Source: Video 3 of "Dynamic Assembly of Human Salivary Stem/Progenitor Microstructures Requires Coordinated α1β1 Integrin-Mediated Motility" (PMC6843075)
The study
The authors take stem/progenitor cells from the parotid glands of human patients, encapsulate them as single cells in a protein-free hyaluronate hydrogel, and film the multicellular structures ("microstructures") that form. They study the structures' dynamics, the basement membrane the cells secrete around themselves, and the role of integrins.

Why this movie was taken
It follows one large microstructure, given as 136 µm in diameter; no treatment is stated for it. Live imaging was brightfield at 37°C, with no fluorescent marker described. The frames look edge-enhanced (bright outlines on black), but the processing is not stated. It is a single panel. The paper identifies the basement membrane at the boundary between cluster and hydrogel; no label identifies the central region or the smaller surrounding objects. The printed clock runs from 00:00 to 02:24 h over 145 frames, so about 1 min per frame if evenly spaced. Scale bar 100 µm.

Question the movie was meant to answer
How do the size, shape and boundary of a large microstructure behave over time, and is any change steady or uneven?

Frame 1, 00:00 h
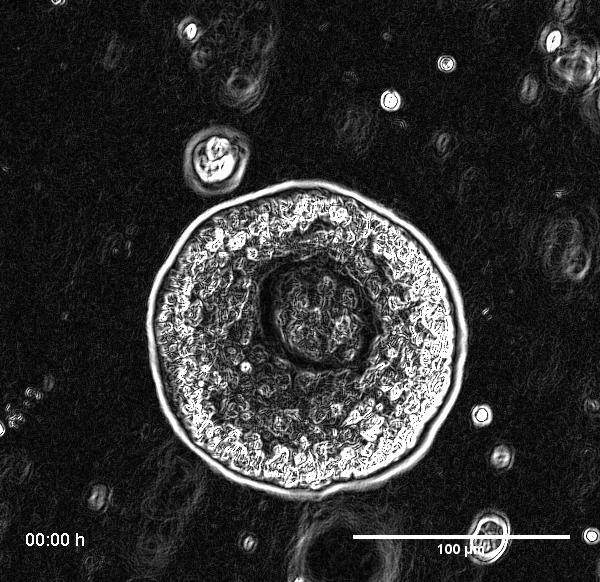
Human parotid stem/progenitor cells, encapsulated singly, have built this large multicellular structure inside a soft hyaluronate gel that supplies no adhesive protein. The cells therefore have to secrete their own basement membrane at the interface with the gel, and in epithelia generally integrins couple such a matrix to the actomyosin cytoskeleton. Cadherin junctions typically hold neighbouring cells together. Over two and a half hours, cell division could add little to such a mass, so faster changes in size or shape would more likely reflect contractility, cell rearrangement, or water and ion transport into or out of an internal space. The movie tests whether the boundary moves at all, and whether it does so smoothly or in bursts.

At the start the structure is nearly circular, about 145 µm across at the middle of its thick, defocused rim, and its outline is continuous with only shallow undulations, as expected if internal pressure and surface tension are roughly balanced. The cells form a thick, densely granular wall around an off-centre region some 50 µm wide, where a smooth rim encloses textured material. This may be a lumen holding shed cells or secretion, but a compact cell core is also possible. A much smaller cluster, about 30 µm across, sits almost against it, and scattered single cells or fragments lie in the gel.

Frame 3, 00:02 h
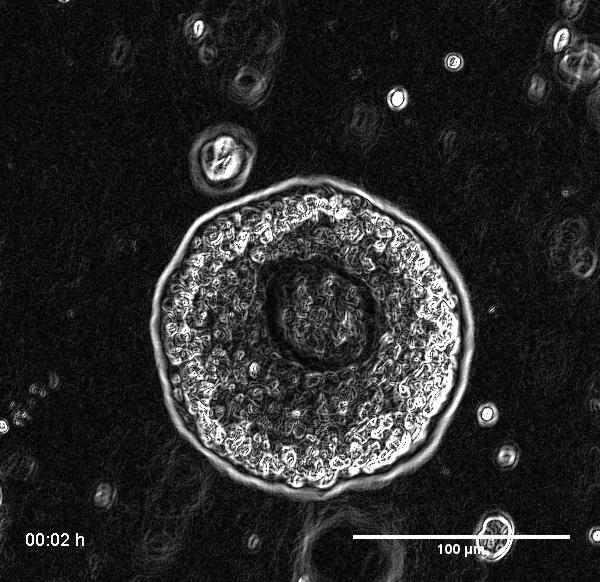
The structure holds its size over these two minutes. The basement membrane-bearing boundary stays continuous and measures about 145 µm across by the scale bar, with any widening only a percent or so. The single cells and the small neighbouring cluster are displaced together with it, so this is drift of the gel or stage and not migration. A shallow notch at one pole persists, while the outline near the small cluster looks slightly flatter and more angular. This could be an early local change in cell tension or pressure, but the rim has also softened with a small focus change, so one interval cannot settle it.

The central region keeps its size and off-centre place. The granular detail in the wall differs from minute to minute, which may reflect shifting organelles or cells as well as focus, so I would not yet call it rearrangement. There is no sign so far of a burst of contraction or swelling.

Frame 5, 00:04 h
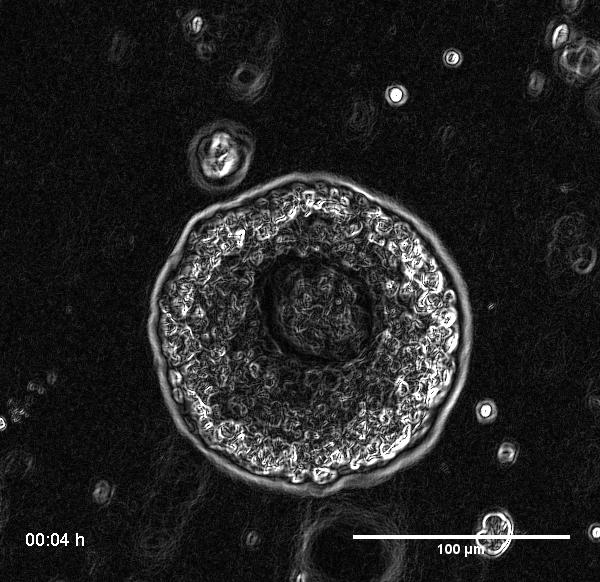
The structure still holds its overall size, but its boundary now seems to be deforming locally. The side facing the small cluster has flattened further, with a blunter bulge turning into a distinct corner at one end, and this sharpens step by step over the two minutes. That strengthens the earlier suspicion of a real shape change, although slight defocus is still dimming the interior. With the diameter constant to within about a percent, the cells are probably redistributing tension along the wall: local actomyosin contraction could flatten one stretch while its neighbours bulge. Slight loss of internal pressure, letting the basement membrane slacken, is an alternative, but it should also shrink the outline. The notch at the opposite pole persists, and the surrounding single cells shift only with the common drift.

The central region keeps its size. Several rounded profiles about 5–7 µm wide now stand out just under the boundary, perhaps cell bulges or large vesicles. A pair at the notched pole keeps its place through these two minutes, so the wall there is not being rearranged wholesale.

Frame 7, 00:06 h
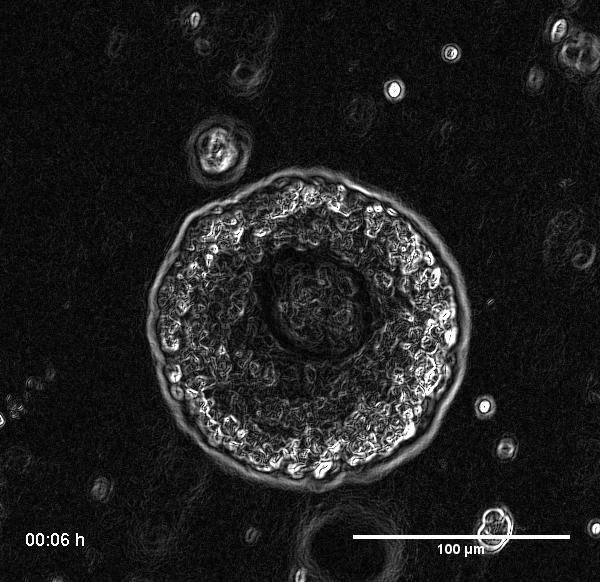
The cells keep the structure's size steady while its surface continues to shift locally. The boundary still spans about 145 µm, the same within measuring error, so there is still no clear net swelling or contraction. On the side facing the small cluster, the corner reaches its sharpest and the stretch beside it is pulled slightly hollow and carries shallow ripples, while a second, lower peak begins to rise at its other end. The deformation is therefore still growing in the direction it began. Actomyosin tension beneath the basement membrane could do this, as could cells pressing on a compliant matrix. The opposite notch persists.

The pair of rounded profiles about 6 µm wide, just inside the boundary at the notched pole, again stays in place once common drift is removed. That favours blebs, vesicles or small cell bulges over fleeting texture. The central region keeps its size, and its dimmer detail may be focus.

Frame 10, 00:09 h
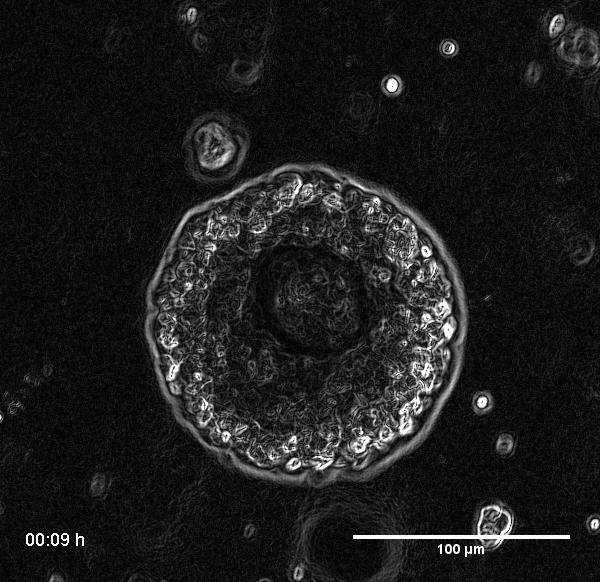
The cells keep the structure's size almost constant, but its surface is becoming slightly more creased. The boundary spans about 144–145 µm, and the narrowing is well under 1%, within measuring error. The outline now has several small indentations: the old notch remains, shallow dents stand out along the wall beside it and on one flank, and the side facing the small cluster stays straight between a sharp corner and a slowly rising peak. Actomyosin pulling inward at separate spots could crease the basement membrane this way. So could a small loss of internal fluid, which would leave the membrane with excess area and let it buckle. The changing focus of the rim may exaggerate the dents.

The central region keeps its size, and some rounded profiles beneath the boundary remain trackable, so the wall is not reorganising wholesale. A lobed group of cells farther off loses its waist while its outline stays fairly sharp, so minute-scale shape change, perhaps cytoskeletal, may not be unique to the large structure. The small neighbouring cluster also looks more angular, but it is out of focus, so its own change is uncertain.

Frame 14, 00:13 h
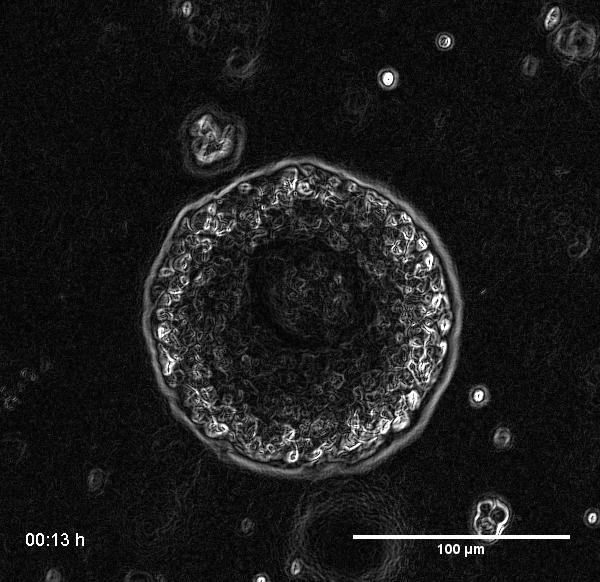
The cells are letting part of the creased surface relax at nearly constant size: the basement membrane-bearing boundary spans about 144 µm. It has narrowed by roughly 1% since 00:04, in steps too small to separate from error one by one but all in the same direction, so a very slow contraction may have begun. The notch at the pole opposite the small cluster shallows over these minutes until it is barely a ripple, and the dent on the adjoining flank smooths out. Release of local actomyosin pulling could let internal pressure and membrane elasticity push the wall back out. Blurring of the rim at that pole may hide part of the notch.

Relaxation is not uniform, since the side facing the small cluster stays flattened, with a corner and fine ripples, and the peak at its other end sharpens. The central region keeps its place and size; its fading rim is probably focus.

The small neighbouring cluster looks deeply lobed, and the farther one regains its constrictions, so its earlier loss of a waist was reversible. Fluctuating cell tension fits the farther one; in the nearby cluster the surrounding halo stays round, so focus may explain much of the change.

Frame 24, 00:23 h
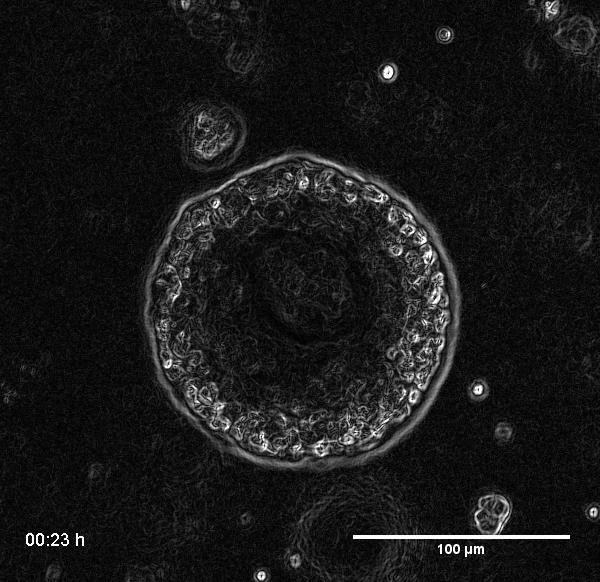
The structure is contracting very slowly while the wall on the small cluster's side becomes more polygonal. The boundary spans about 142–143 µm, 1% less than ten minutes earlier and nearly 2% less than at 00:04; the decline is smooth, which makes random error unlikely, although slow focus drift could contribute. The flattened stretch now runs almost straight between two corners; one has sharpened gradually into a low peak, and the wall beyond it is straight too. The opposite side stays smoothly rounded. Sustained tension along those stretches could explain this, as could slack membrane or uneven gel resistance. Because this facet has persisted while dents elsewhere came and went, it looks like the longer-lived feature.

Coarse granular detail fades from the inner wall, leaving a narrower peripheral band of rounded profiles. Cells or organelles may be shifting, but the central region keeps its place and approximate size while dimming, so a focus change is more likely.

The farther small neighbour keeps a waist and two lobes. The nearby cluster loses its distinct lobes, but its inner detail breaks up as its halo changes, so this is more likely focus than a change in cell tension.

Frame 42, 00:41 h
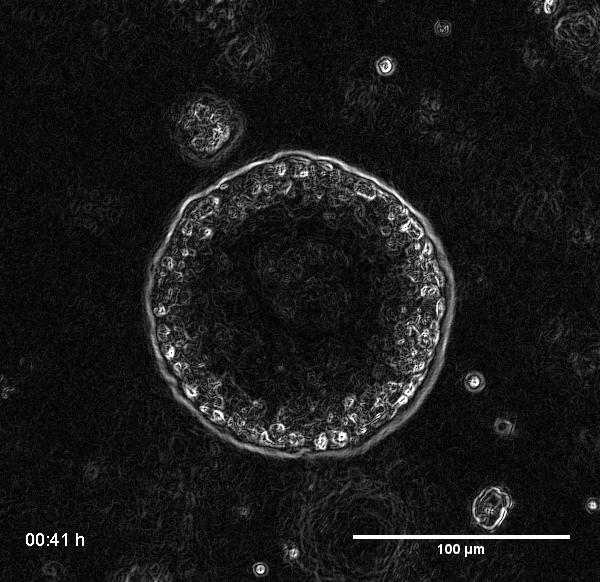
The structure keeps contracting slowly, and the loss is now well beyond measuring error. The basement membrane-bearing boundary narrows from about 142.5 to 139 µm, at a steady 0.2 µm a minute with no sudden collapse, and both the rim and the profiles beneath it move inward on all sides once common drift is removed. Since 00:04 the diameter has fallen 4%, roughly 12% of volume if the structure is a sphere. The nearest cells in the gel hardly follow it inward, however, so either the gel does not recoil with the wall or slow focus drift accounts for part of the narrowing.

Slow fluid loss could do this, as could rising actomyosin tension squeezing the wall. Shallow scallops persist along both flanks, and a small notch shows at the pole opposite the small cluster, but the outline as a whole becomes slightly smoother, not more creased. That gives little support for a slack membrane buckling over ever smaller contents. The peak on the cluster's side sharpens until about 00:35, then blunts into a flatter top.

A pair of rounded profiles at the notched pole stays put for over ten minutes, so the cells there are not streaming past one another. The central region is faint but still traceable, about 55 µm across, so it has not shrunk with the structure.

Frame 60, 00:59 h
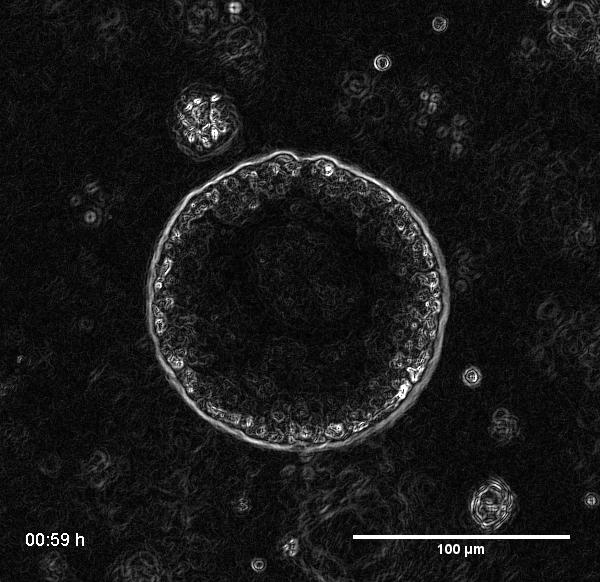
The structure keeps contracting slowly, and its wall now folds at one spot. The boundary narrows from about 139 to 136.5 µm without a sudden step, bringing the total loss since 00:04 to about 6% in diameter, or some 17% of volume if spherical. Gradual fluid loss fits this pace, as does sustained actomyosin tension. Focus is also shifting, since neighbouring cells sharpen or blur. The nearest gel cells have moved inward by under 1 µm in nearly an hour, where an attached elastic gel should have carried them 2–3 µm, so the true contraction may be smaller than it looks.

The fold forms faster. In the last several minutes, the blunt top beside the small cluster splits into two bulges around a cleft, while the adjoining facet, which I called long-lived, rounds out and its far corner softens. An inward pull at that point could do this. Buckling of slack basement membrane as the contents shrink could too, but the rest of the outline is getting smoother, which favours a local cause. The rounded profiles form a thinner peripheral band, probably partly through focus.

The central region is faint but now looks almost 60 µm wide, so if anything it widens while the whole structure narrows.

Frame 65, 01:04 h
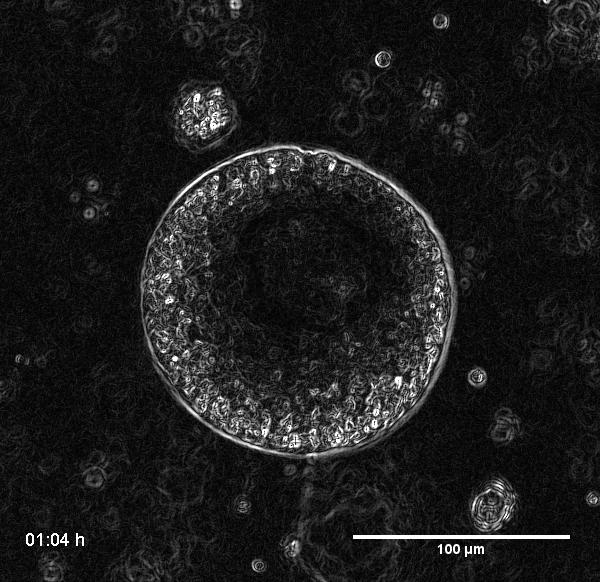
The structure abruptly reverses its slow contraction and swells, regaining in five minutes about three-quarters of the diameter it lost over almost an hour. Its diameter rises from about 136.5 to 143 µm, in every direction and fastest towards the end, when it gains 2 µm in one minute. If it is spherical, that is some 15% more volume. The nearest single cells and the small cluster are pushed outward by more than 2 µm, while distant ones move less. That is close to what a sphere swelling inside an incompressible gel should do, so focus alone cannot explain it.

The cleft beside the small cluster fills as its two bulges flatten to a small nick, and the outline becomes smoother. This suits slack basement membrane being drawn taut as contents refill. Water inflow must probably accompany the swelling. Relaxing actomyosin could allow it by releasing stored elastic strain, or ion transport could drive it; the movie cannot separate these.

Granular profiles now fill a deeper band of the wall, perhaps as cells swell or spread or through focus. The central region persists faintly and was already about 60–65 µm wide in the first two minutes, before the fastest swelling.

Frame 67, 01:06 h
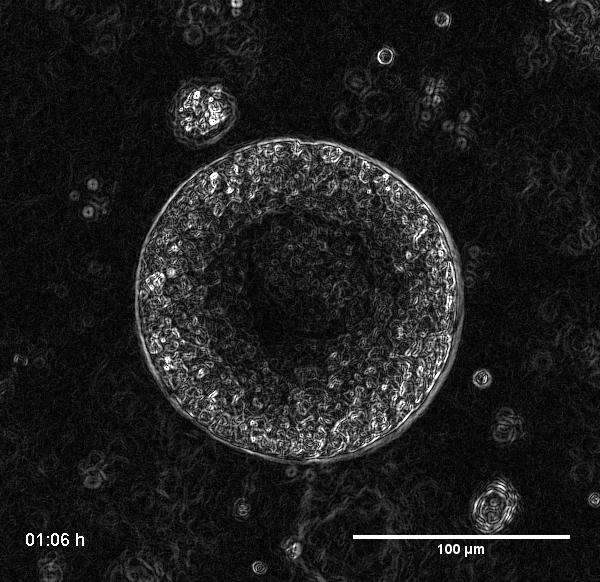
The structure keeps swelling, and at its fastest: its diameter rises from about 143 to 149 µm in two one-minute steps of roughly 3 µm each. That is about 14% more volume if it is a sphere, and it makes the structure larger than at any time so far, some 3% wider than its earlier maximum. A few minutes of swelling have therefore more than undone a far slower contraction, so change is strongly asymmetric.

Cells just outside the wall again move outward more than distant ones, confirming that the structure is pushing on the gel. The nick beside the small cluster almost disappears as the boundary rounds out, consistent with the basement membrane being drawn taut. Water is probably still entering, through osmotic transport, relaxing contractility or both.

The granular band reaches deeper from the boundary, with no clear thinning as would be expected if only a central lumen filled. Swelling or spreading cells could explain this, but focus could too. Individual profiles are too changeable to follow reliably.

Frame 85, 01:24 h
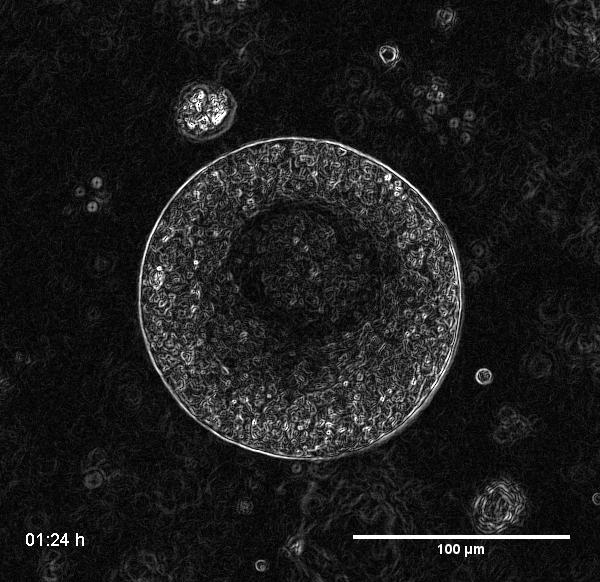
The structure swells for one more minute, to about 150 µm at 01:07, and then stops, so the burst ends on a plateau without a rebound collapse. Counted from its smallest size, it has gained about 10% in diameter, or a third in volume if spherical. It then eases to just under 148 µm by about 01:16 and holds there. This is a small, smooth loss that may be partial relaxation, though the sharper rim may contribute. The outline stays almost circular, without folds, which suggests contents and basement membrane have reached a new balance, probably with water entry and loss nearly matched and the membrane taut.

The central region becomes distinct again, still off-centre, within a few minutes. It now spans roughly 65–70 µm, against about 50 µm at the start, with a thinner wall toward the small cluster. Even if it is a lumen, this widening would account for only about a quarter of the volume gained. Most of the gain would then lie in the wall, as swollen cells or fluid between them, unless the true cavity is larger than the region we can see. Focus is changing too, since neighbours blur, so a different optical section could explain some of the widening.

Profiles on two flanks of the wall remain trackable, so cells there are not streaming past one another.

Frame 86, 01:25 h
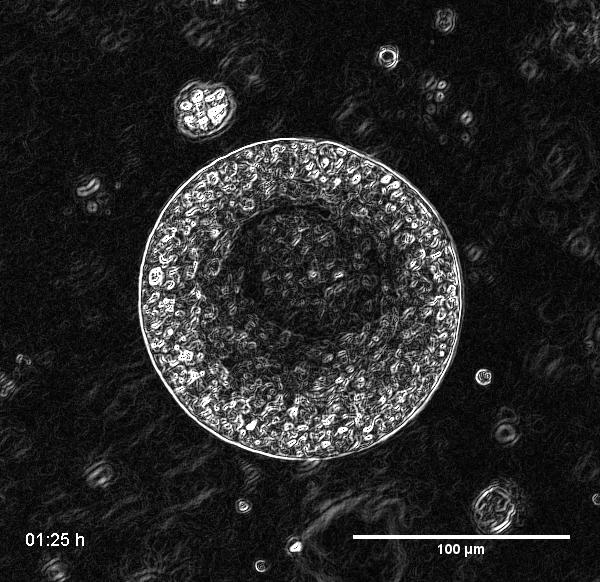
The structure stays on its plateau: the basement membrane-bearing boundary still spans about 148 µm and is nearly circular, so water entry and loss probably remain matched and the membrane taut. A tiny nick appears at the pole nearest the small cluster, too slight and too new to call a renewed fold.

The wall's rounded profiles become much crisper within this one minute, but objects out in the gel sharpen or change form too. This is a focus shift, not cells rounding up or secreting. The large profile just inside one flank keeps its place, so the wall has not rearranged.

The central region keeps its off-centre place and its width of roughly 70 µm despite the new focus, which modestly strengthens the case that it really widened. Small discrete bodies, about 3 µm across, now stand out within it. They could be shed material in a lumen, but in brightfield they could equally belong to wall cells above or below.

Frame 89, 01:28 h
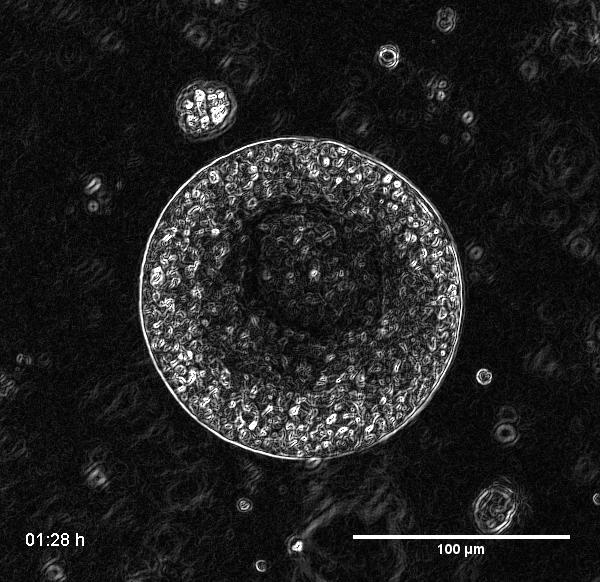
The structure is still on its plateau. The basement membrane-bearing boundary holds at about 148 µm and stays nearly circular, so water gain and loss probably remain balanced. The tiny nick at the pole nearest the small cluster persists without deepening, so there is no sign yet of renewed contraction or buckling.

The central region keeps its place while its edge away from the small cluster becomes easier to trace, at roughly 65 µm across. Wall profiles and objects in the gel change sharpness too, so this is probably focus and not further filling. Of the small bodies within it, the most prominent and two neighbours stay put for three minutes, while another fades in place. Particles of 3 µm floating in watery fluid should wander several micrometres in that time. These bodies are therefore more likely held in viscous secretion or attached to cells, or belong to wall cells above or below, which weakens the idea of loose debris in a watery lumen.

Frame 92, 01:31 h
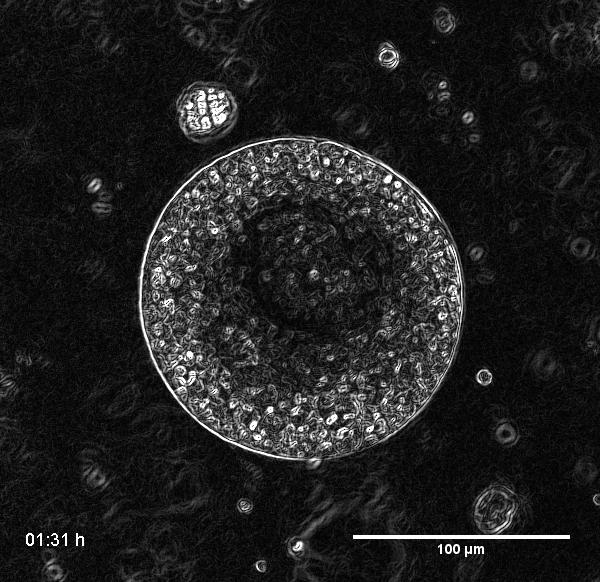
The structure remains on its plateau: its basement membrane-bearing boundary still spans about 148 µm and is nearly circular, with no measurable change in any minute. Roughly 25 minutes after the burst ended, the cells are therefore keeping nearly all the volume they gained, probably with water entry and loss still matched. The tiny nick at the pole nearest the small cluster persists but does not clearly deepen, so renewed buckling has not begun.

The wall's granules turn finer and the small cluster's interior looks more blocky, mostly in one step around 01:30. Objects in the gel change in the same step, so this is refocusing and not cell rearrangement.

The central region keeps its place and approximate width. Its most prominent small body has now stayed put for about six minutes, when a free 3 µm particle in watery fluid should wander more than 10 µm. This strengthens the view that it is attached to cells, part of the wall, or held in viscous material.

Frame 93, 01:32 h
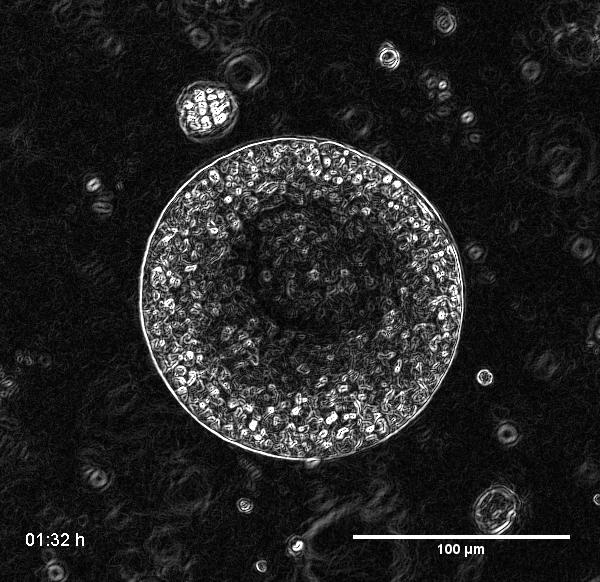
The structure stays on its plateau for another minute: its basement membrane-bearing boundary still spans about 148 µm and is nearly circular, so the cells are neither contracting nor swelling measurably. Water gain and loss are probably still matched.

The tiny nick at the pole nearest the small cluster remains, and a faint line now seems to run from it several micrometres into the wall. This could be a cell–cell border or a shallow fold meeting the surface where the earlier cleft closed, which would make that spot a mechanical weak point. It is new in one frame, though, and the boundary itself has not visibly deepened there.

Profiles in the wall become crisper, but so do several objects out in the gel, so this is refocusing and not cell activity. The central region keeps its place and width, and its most prominent small body and two neighbours again stay put, consistent with their being anchored or held in viscous material.

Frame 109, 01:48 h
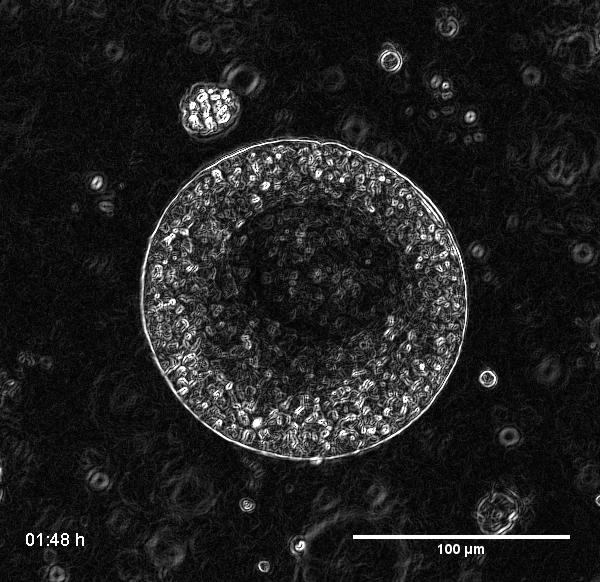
The structure holds its plateau for another quarter of an hour. The basement membrane-bearing boundary spans about 148–149 µm, and any widening is under 1%, so water gain and loss probably still balance. About 40 minutes after the burst, no slow contraction like the earlier one has begun. Its shape does drift: it becomes slightly oval, with its long axis now nearly 4% longer than its short one. The nick at the pole nearest the small cluster persists as a shallow step, with faint ripples beside it. The line that seemed to run inward from it is no longer traceable, which weakens my suggestion of a fold there.

The central region also looks broader and more oval, roughly 75 µm across its long axis, with a sharper margin from about 01:40, and it stretches roughly along the same direction as the whole structure. Uneven tension in the wall or uneven resistance of the gel could elongate both, but objects in the gel refocus too, so a different optical section may explain much of it. Its most prominent small body stays put throughout, strengthening the case that it is anchored or held in viscous material.

The small cluster looks slightly flatter and lobed, perhaps through cell tension, though focus may contribute.

